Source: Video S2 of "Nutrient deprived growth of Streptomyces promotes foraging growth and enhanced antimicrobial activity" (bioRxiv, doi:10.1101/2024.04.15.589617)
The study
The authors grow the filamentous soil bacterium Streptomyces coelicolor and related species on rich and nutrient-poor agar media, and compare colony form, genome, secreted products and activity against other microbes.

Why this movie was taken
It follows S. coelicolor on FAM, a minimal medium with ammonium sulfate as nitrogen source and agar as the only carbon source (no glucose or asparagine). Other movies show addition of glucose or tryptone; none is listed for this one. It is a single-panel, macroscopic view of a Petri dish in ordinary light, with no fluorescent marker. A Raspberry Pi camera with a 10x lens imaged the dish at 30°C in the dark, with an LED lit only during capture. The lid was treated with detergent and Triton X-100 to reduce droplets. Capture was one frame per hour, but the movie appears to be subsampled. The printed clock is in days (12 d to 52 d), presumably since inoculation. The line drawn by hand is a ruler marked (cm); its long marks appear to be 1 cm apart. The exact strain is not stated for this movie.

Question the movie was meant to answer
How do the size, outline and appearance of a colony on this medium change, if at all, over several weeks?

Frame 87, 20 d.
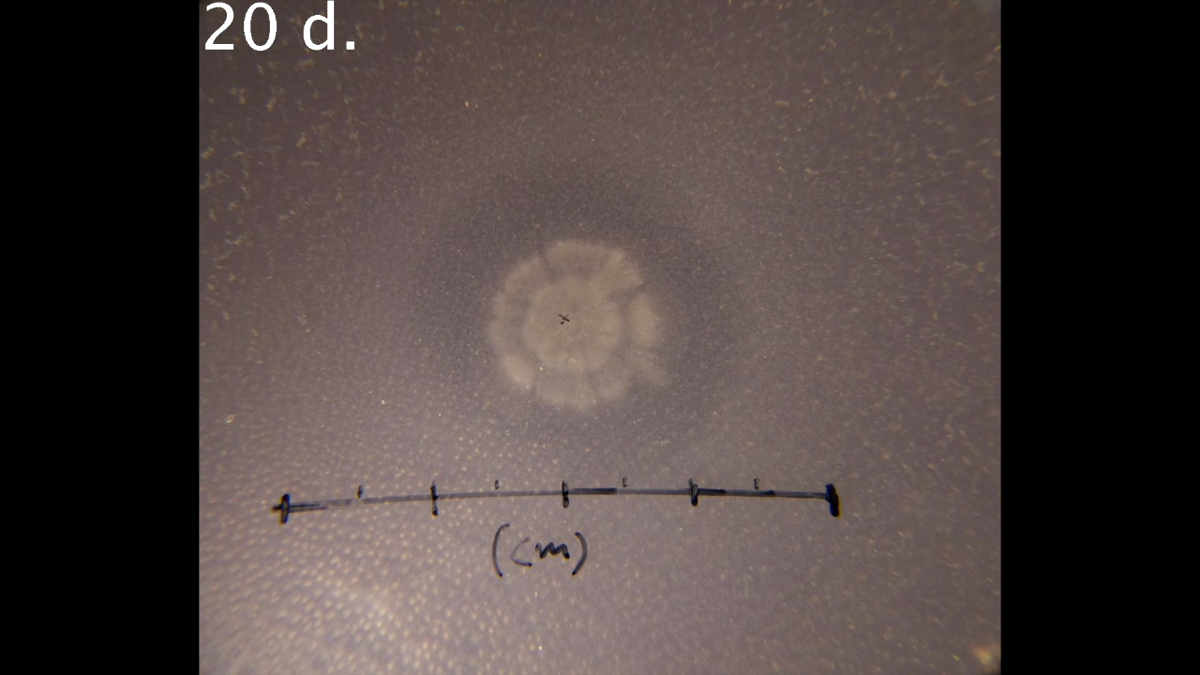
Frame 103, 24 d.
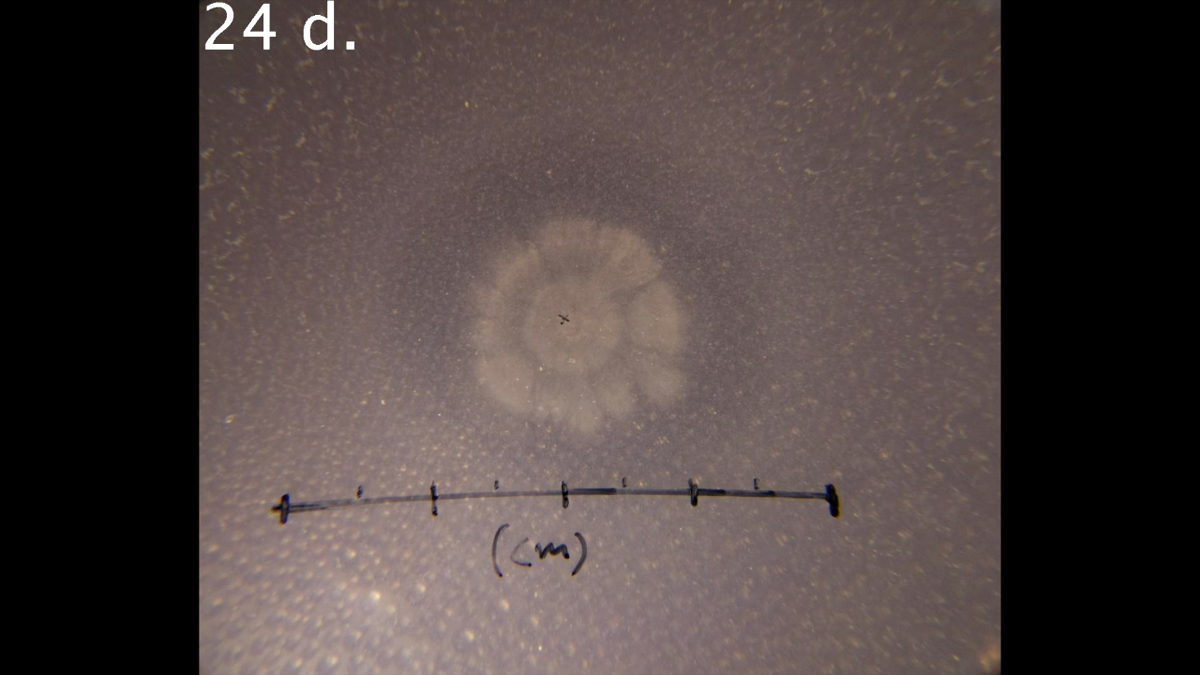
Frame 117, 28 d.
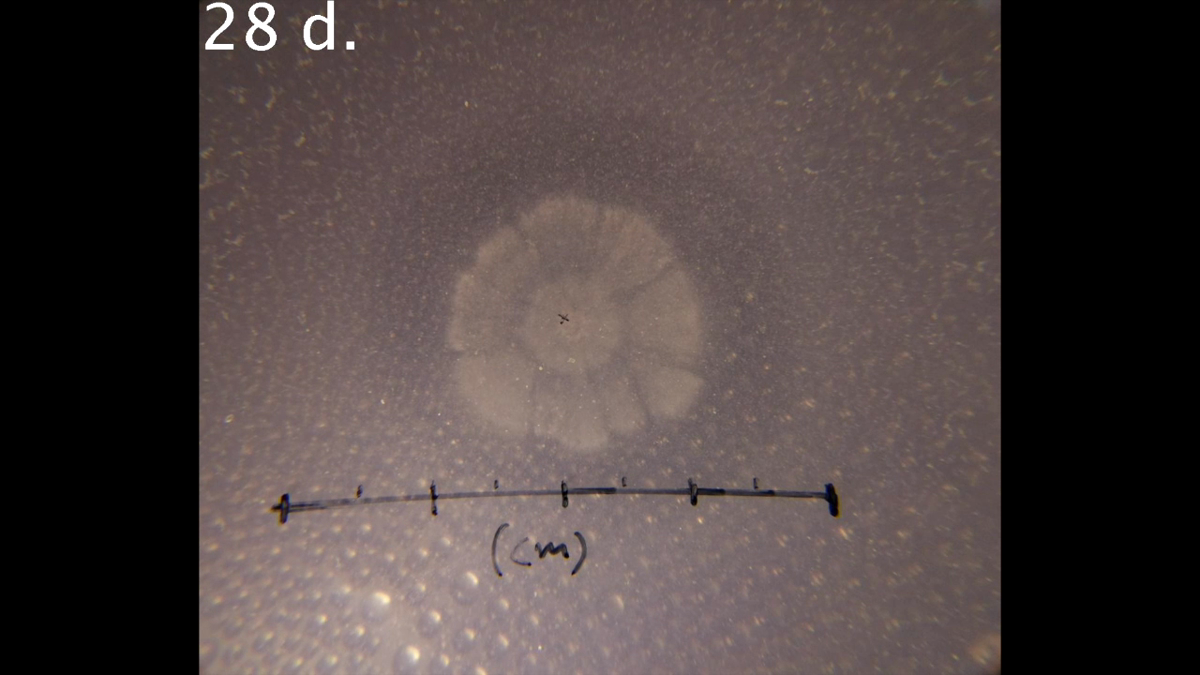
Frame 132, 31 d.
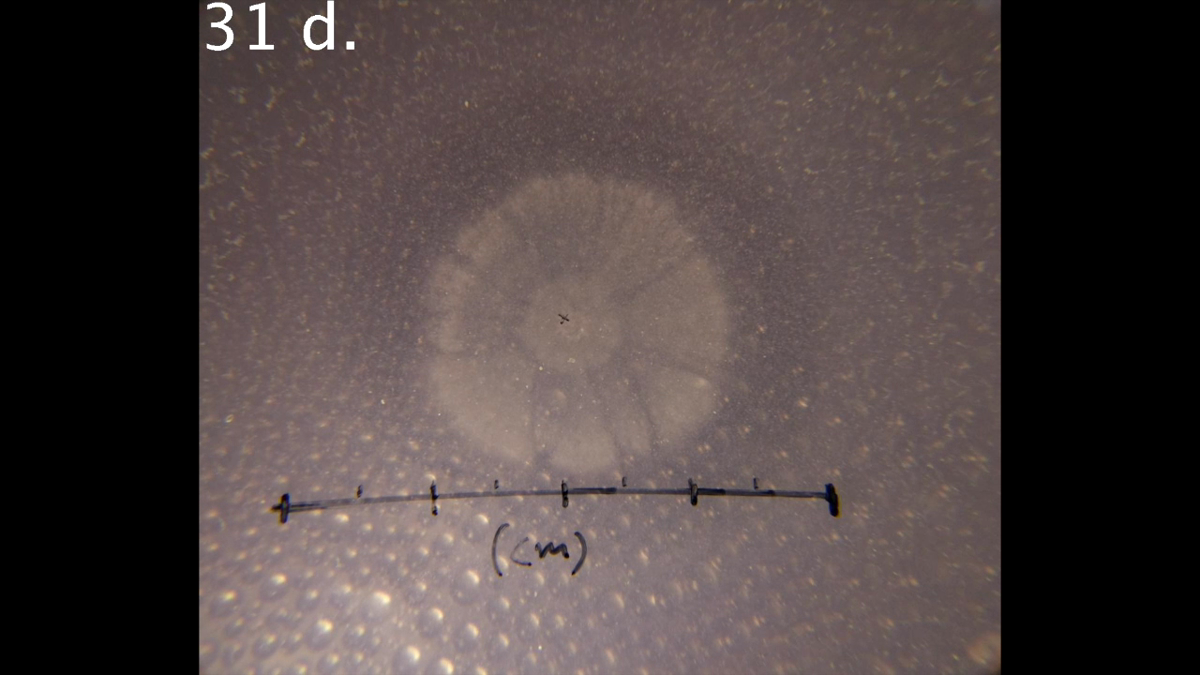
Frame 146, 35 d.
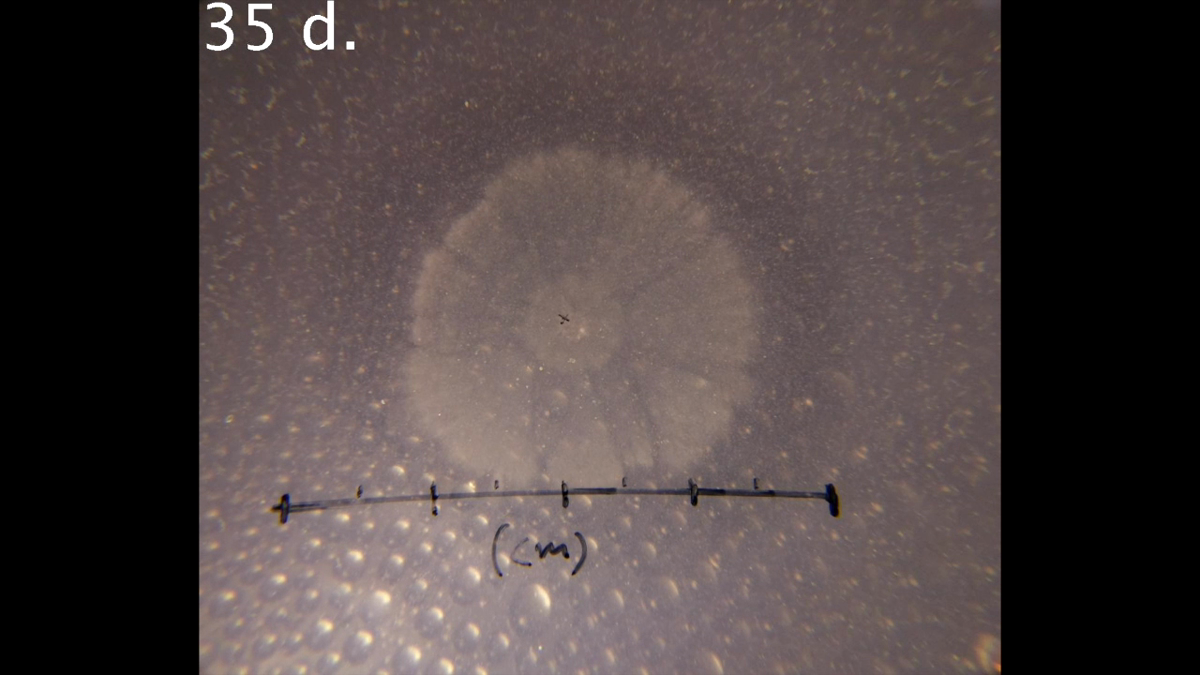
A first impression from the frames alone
Sectors advance in repeated, unsynchronised cycles: crisp edge, hazy fringe, thickening, new crisp edge. Seen: one flank holds a sharp margin until about day 22 to 23 and then sends out haze. The same side does this again around day 30 and day 36 to 38, and the shoulder again around day 40 to 41. Former edges remain inside as denser lines, so the mycelium keeps a partial record of pauses. The restarts are spaced roughly 4 to 8 days apart, but they are few and were judged by eye. Inference: this resembles terraced growth in which exploration alternates with consolidation. A possible mechanism is that a paused edge branches and accumulates secreted agarase until released sugar passes a threshold, then sparse tips leave. Each sector having its own phase argues against a purely global cause such as incubator temperature.

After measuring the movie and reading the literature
One flank of a bacterial colony advances in surges
In one Streptomyces colony living on bare agar, the edge of one flank slowed and thickened and then surged as a faint fringe, three times strongly at about six-day spacing and then twice more weakly, while the top and upper right of the same colony spread almost steadily.

This rests on one colony, with no replicate and no direct view of hyphae, so cause and mechanism are untested.

Streptomyces coelicolor on FAM has only agar as carbon source and spreads as a thin, mostly submerged mycelium. The authors call this 'continuous outward expansion'. In this movie that fits the top and upper right, but not the upper-left flank.

Angle-by-time kymographs show a clear staircase in an arc of about 120 to 188 degrees. After the colony-wide start near day 16, the edge surged strongly at days 23.7, 29.9 and 35.9, and weakly at 40.1 and 43.6. Early slow phases ran near 0.2 mm/day and surges near 0.7 mm/day, with first steps of about 2.6 mm. The rhythm then shortened and faded.

The described sequence of crisp edge, haze, thickening and new edge is seen. Fringe width follows speed (r = 0.94), though both come from the same brightness profiles. Brightness behind the edge builds during slow phases and peaks before each of the three strong restarts. Brightening varies less than speed (CV 0.11 against 0.36). I infer that growth continues during slow phases but goes into density. Against a simple version, brightening still rises somewhat with speed (r = 0.52), the fourth restart comes at lower brightness, and the threshold-free front is less stepped.

Two parts of the original claim do not hold. Within the arc the cycles are nearly synchronous: four sub-arcs agree within a quarter of a day. And pulsing is not exclusive to the flank: 5 of 13 other arcs surge near days 23-24 and again near days 28-31, mostly more weakly. The control at 45-105 degrees is nearly steady, so a plate-wide rhythm cannot be the sole cause, but a weak shared trigger, or simply the shared start, remains possible. Strict periodicity is unproven: 3 of 5 sub-arcs beat smoothed noise. The agarase-threshold idea is untested, and a crude halo measure showed no pulse.

Drift and edge threshold do not explain the steps. No other movie shows the surges (0 of 3), though none is a true replicate; S3 shows faint lines mainly confined to one sector.

The paper reports sectors, not surges. Its stills are days 12 and 52, and its 15-week colony shows no obvious bands. Growth waves over hours are known in Streptomyces. What remains new is a multi-day slow-and-surge advance in one arc. Next: image replicate FAM plates hourly, and subculture pulsing and steady flanks.

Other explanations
1) Weak plate-wide trigger (temperature, humidity, handling) acting on sensitive arcs: for, 5 of 13 other arcs surge near the first two restarts; against, 45-105 deg is nearly steady (CV 0.07), and restart intervals shorten. About 0.2; not excluded. As sole and equal cause everywhere: about 0.05.
2) Droplets, focus, drift, edge threshold: for, droplets grow on the adjoining lower left and the threshold-free front is less stepped; against, four thresholds agree, drift is about 1 px against steps of about 35 px, and the haze is visible by eye. About 0.05.
3) Irregular slow and fast episodes with no true period: 2 of 5 sub-arcs do not beat noise. About 0.3 against strict periodicity; the episodes themselves stand.
4) Why this arc, local agar or lid conditions: for, condensation lies nearby; against, surges fade as droplets enlarge. About 0.4.
5) Why this arc, heritable variant lineage: for, bounded arc, and S3 lines stop at sector borders; against, weaker surges elsewhere, and the paper's sequenced sectors had three point-mutated genes with no growth effect found. About 0.25.
6) Independent oscillator in each sector (first reader): sub-arcs are near lockstep. About 0.1.

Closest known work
Nearest opened: PMC1249576 (passages). Streptomyces antibioticus surface cultures grow in successive waves separated by temporary arrests. Same: pause and regrowth in a streptomycete. Different: hours within a 4-day cycle, confluent cultures, tied to cell-death rounds and growth between circles. Left as new: repeated slow/surge advance of one colony arc over days on agar as carbon source.
PMC8857140 (passages): B. subtilis biofilm growth oscillations. Same: starvation-linked pauses. Different: 2-4 h, potassium signalling, period lengthening with size; here days and shortening.
PMC5207766 (passages): Streptomyces exploration, about 1.5 um/min on the surface; passages seen describe no repeated pauses.
PMC11227530 (abstract only): week-long electrical oscillation in a fungal mycelium; similar timescale, different quantity.
Swarm terraces and fungal zonation: established knowledge, not opened.

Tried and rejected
Plate-wide cause as sole and equal driver (control arc steady); a weak shared trigger was not rejected. Drift and threshold artefacts. Independent phase for each sector. Pulsing halo: no correlation. S1 bright striped sector as a repeat: stripes mostly radial, edge smooth. Regular ring spacing in S3: peaks uneven at 110, 130, 166 px. First S1 kymograph used a wrong centre and was redone. Exclusive confinement to one arc, held in my first draft, was dropped because 5 of 13 other arcs surge near the same days.

